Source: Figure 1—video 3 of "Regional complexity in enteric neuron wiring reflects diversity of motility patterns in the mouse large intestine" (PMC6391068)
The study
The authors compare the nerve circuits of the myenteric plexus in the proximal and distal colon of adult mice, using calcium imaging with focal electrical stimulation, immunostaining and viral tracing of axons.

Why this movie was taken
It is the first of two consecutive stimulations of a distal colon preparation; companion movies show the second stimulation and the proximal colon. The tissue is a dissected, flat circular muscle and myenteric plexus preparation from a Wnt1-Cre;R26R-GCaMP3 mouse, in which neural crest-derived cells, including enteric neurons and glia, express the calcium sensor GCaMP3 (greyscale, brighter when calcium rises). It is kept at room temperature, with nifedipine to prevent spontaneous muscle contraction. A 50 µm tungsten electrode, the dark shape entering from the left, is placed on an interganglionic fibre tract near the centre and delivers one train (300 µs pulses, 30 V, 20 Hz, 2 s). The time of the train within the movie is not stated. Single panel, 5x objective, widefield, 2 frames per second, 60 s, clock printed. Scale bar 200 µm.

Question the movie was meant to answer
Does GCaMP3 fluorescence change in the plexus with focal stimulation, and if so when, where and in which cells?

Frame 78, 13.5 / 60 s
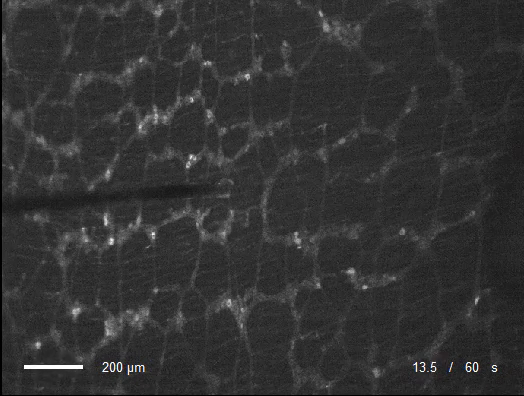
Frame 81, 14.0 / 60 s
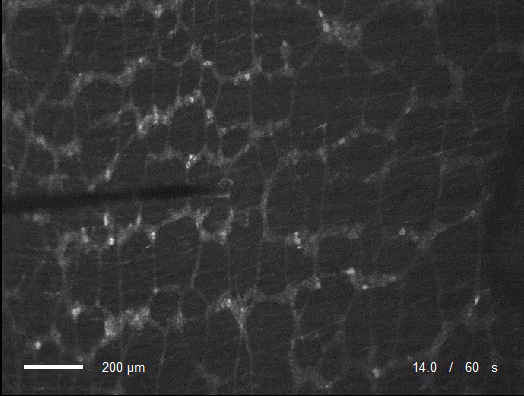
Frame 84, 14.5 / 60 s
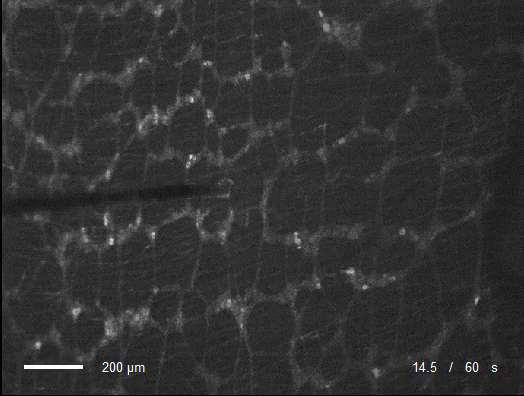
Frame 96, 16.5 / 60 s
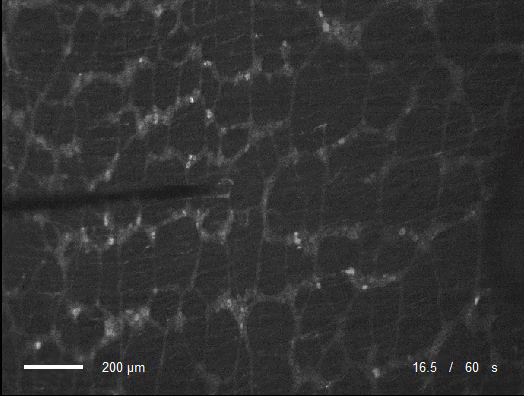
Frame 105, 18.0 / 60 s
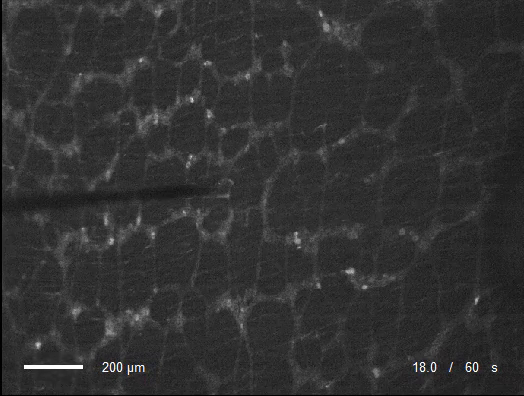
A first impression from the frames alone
Sparse, non-spreading calcium events continue for about 28 s after a 2 s train. Seen in frames: after the common response fades, over a dozen single sites switch on or re-brighten between about 13.5 and 40 s. Neighbours keep dimming, nothing spreads outward, and many of the sites had already responded to the train. Only one weak isolated transient appears in the 10 s before the train, and almost nothing after about 45 s. My notes on the companion movie record at least five of the same sites lighting late again, four of them at similar times, so chance is a weak explanation. Established: enteric neurons can show slow synaptic potentials lasting tens of seconds, and enteric glia can respond with a delay. Inference: the circuit may keep a hidden, cell-specific trace of the train that different cells read out with different fixed delays. The background describes no such late phase.

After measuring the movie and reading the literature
Small gut cells light up late after stimulation
In one piece of mouse distal colon, small scattered spots gave single calcium pulses about 9 to 28 seconds after a brief shock to a nerve strand, and 4 of 10 did so again at the next shock; they may be support cells (glia), but their identity was not tested.

No sham, blocker or cell marker is available, so what the late cells are and what drives them is untested.

In mouse distal colon, a two-second shock to one nerve strand makes many enteric neurons flash together. The first reader saw something afterwards: single points lighting one by one. That is real. The tissue hardly moves. Across the two distal movies, which show one preparation, 16 strong events fall at 16-39.5 s, against 1 before the train and 0 at 45-59 s (my earlier 18 was a miscount). The excess is clear against all quiet time (P=0.0003), weak against the short pre-train period alone (P=0.09), and diluted by noise at a looser cut (8, 37 and 9 events). The one strong early event is at a site that also fires late in the companion movie, so some activity is probably spontaneous.

The events stay single: their surround is flat and latency does not grow with distance. Four of ten sites fire late again at the second train, against about 5% of ordinary responders.

Two parts of the first account fail. First, the late sites are mostly not cells that had answered the train: only 2 of 9 in this movie and 0 of 7 in the next are peaks of the early response. Second, fixed delays are not shown. Distal latencies match no better than shuffled ones (P=0.17). Proximal ones seemed to match, but a control with the sign reversed repeats as often, so the moving proximal tissue cannot support the claim.

The late spots are small, about 10 by 17 um, against 14 by 25 um for fitted train responders. Artificial spots of the larger size, added at late-event brightness, were never measured that small. Yet the paper's neurons vary enough in area to include such cells, and rise and decay times overlap.

The simplest account is enteric glia, which carry the sensor too. The same laboratory reported that colonic myenteric glia answer such a train after neurons, and that overlying fibres lend them a false early signal. Against this, in submucosal plexus the identical train gave delayed glial responses, at about 20 s, only with a VPAC2 blocker. Small neurons under slow synaptic drive remain a serious rival.

The paper's figures for this experiment plot peak amplitude, number, place and size, and no late phase. What is left as new is modest: a drug-free late phase with partly repeating sites, in one preparation. Sox10 and HuC/D staining, a P2Y1 blocker and long sham recordings would decide it.

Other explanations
1. Small neurons firing late through slow EPSPs or polysynaptic input, about 0.28. For: such trains evoke slow EPSPs; 2 of 9 main sites are real train-response peaks; kinetics overlap. Against: 14 of 16 are not train-response peaks and the spots are smaller. A mixture is possible. Drug and marker tests cannot be run.
2. Spontaneous activity, about 0.10. For: the only strong pre-train event (4.5 s) is at a site that fires at 28.5 s in video 4; one proximal site fires at 41.5 and 46.5 s, then 39.5 and 49.5 s. Against: 0 events at z>6 at 45-59 s in both distal movies. A sham is needed and absent.
3. Movement or compression, about 0.02 for distal; a serious concern for proximal, where tissue moves about 2 px and reversed-sign steps also repeat.
4. Hidden trace read out with fixed delays: not supported. Distal: four pairs 19.5/21.5, 21.5/21.5, 27.5/25.5, 33.5/22.0 s, shuffle P=0.17; reverse P=0.33. Proximal timing match (before 35 s, P=0.001 and 0.013) is not specific: reversed-sign steps give P=0.0001 and 0.09.

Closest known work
Nearest: PMC3801083 (opened; same lab). Same: colonic myenteric ganglia, 2 s 20 Hz train to a connective, glia responding after neurons, false early phase from fibres; same GCaMP3 mouse used elsewhere in it. Differs: the tissue figure for delayed glia uses Fluo4; no field-wide map or test of site repeat in passages read. PMC5403822 (opened): identical train, delayed glial responses at 20.5 +/- 2.9 s, 1.3 glia per ganglion; differs: jejunal submucosal plexus, only with VPAC2 antagonist, none in time controls. PMC4639702 (opened): mouse colon, glia follow neurons, patchy and longer; differs: motor complexes, not a focal train. PMC6504831 (opened): delayed glial transients to NMDA, slow transmission in distal colon. PMC9232139 (opened): neuronal excitability changed long after a train; no discrete late events in passages read. PMC12487589 (opened): motor complexes, no latency found. LEFT AS NEW: a drug-free, late (9-28 s), sparse myenteric phase with 4 of 10 sites repeating in one preparation.

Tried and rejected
Fixed delays: distal P=0.17 and 0.33. Proximal repeat as independent support: withdrawn, because reversed-sign steps repeat as often; a check also counted two sites twice. A check rate (18 v 1) was a miscount; replaced by 16 v 1. Outward wave: no distance-latency relation. Drift and repeated frames: rejected for distal. Half-maximum footprints returned neuropil for the train response, replaced by Gaussian fits and injected controls. Brightness-matched responders: only 4, not relied on. Kinetics as a cell-type test: not decisive.

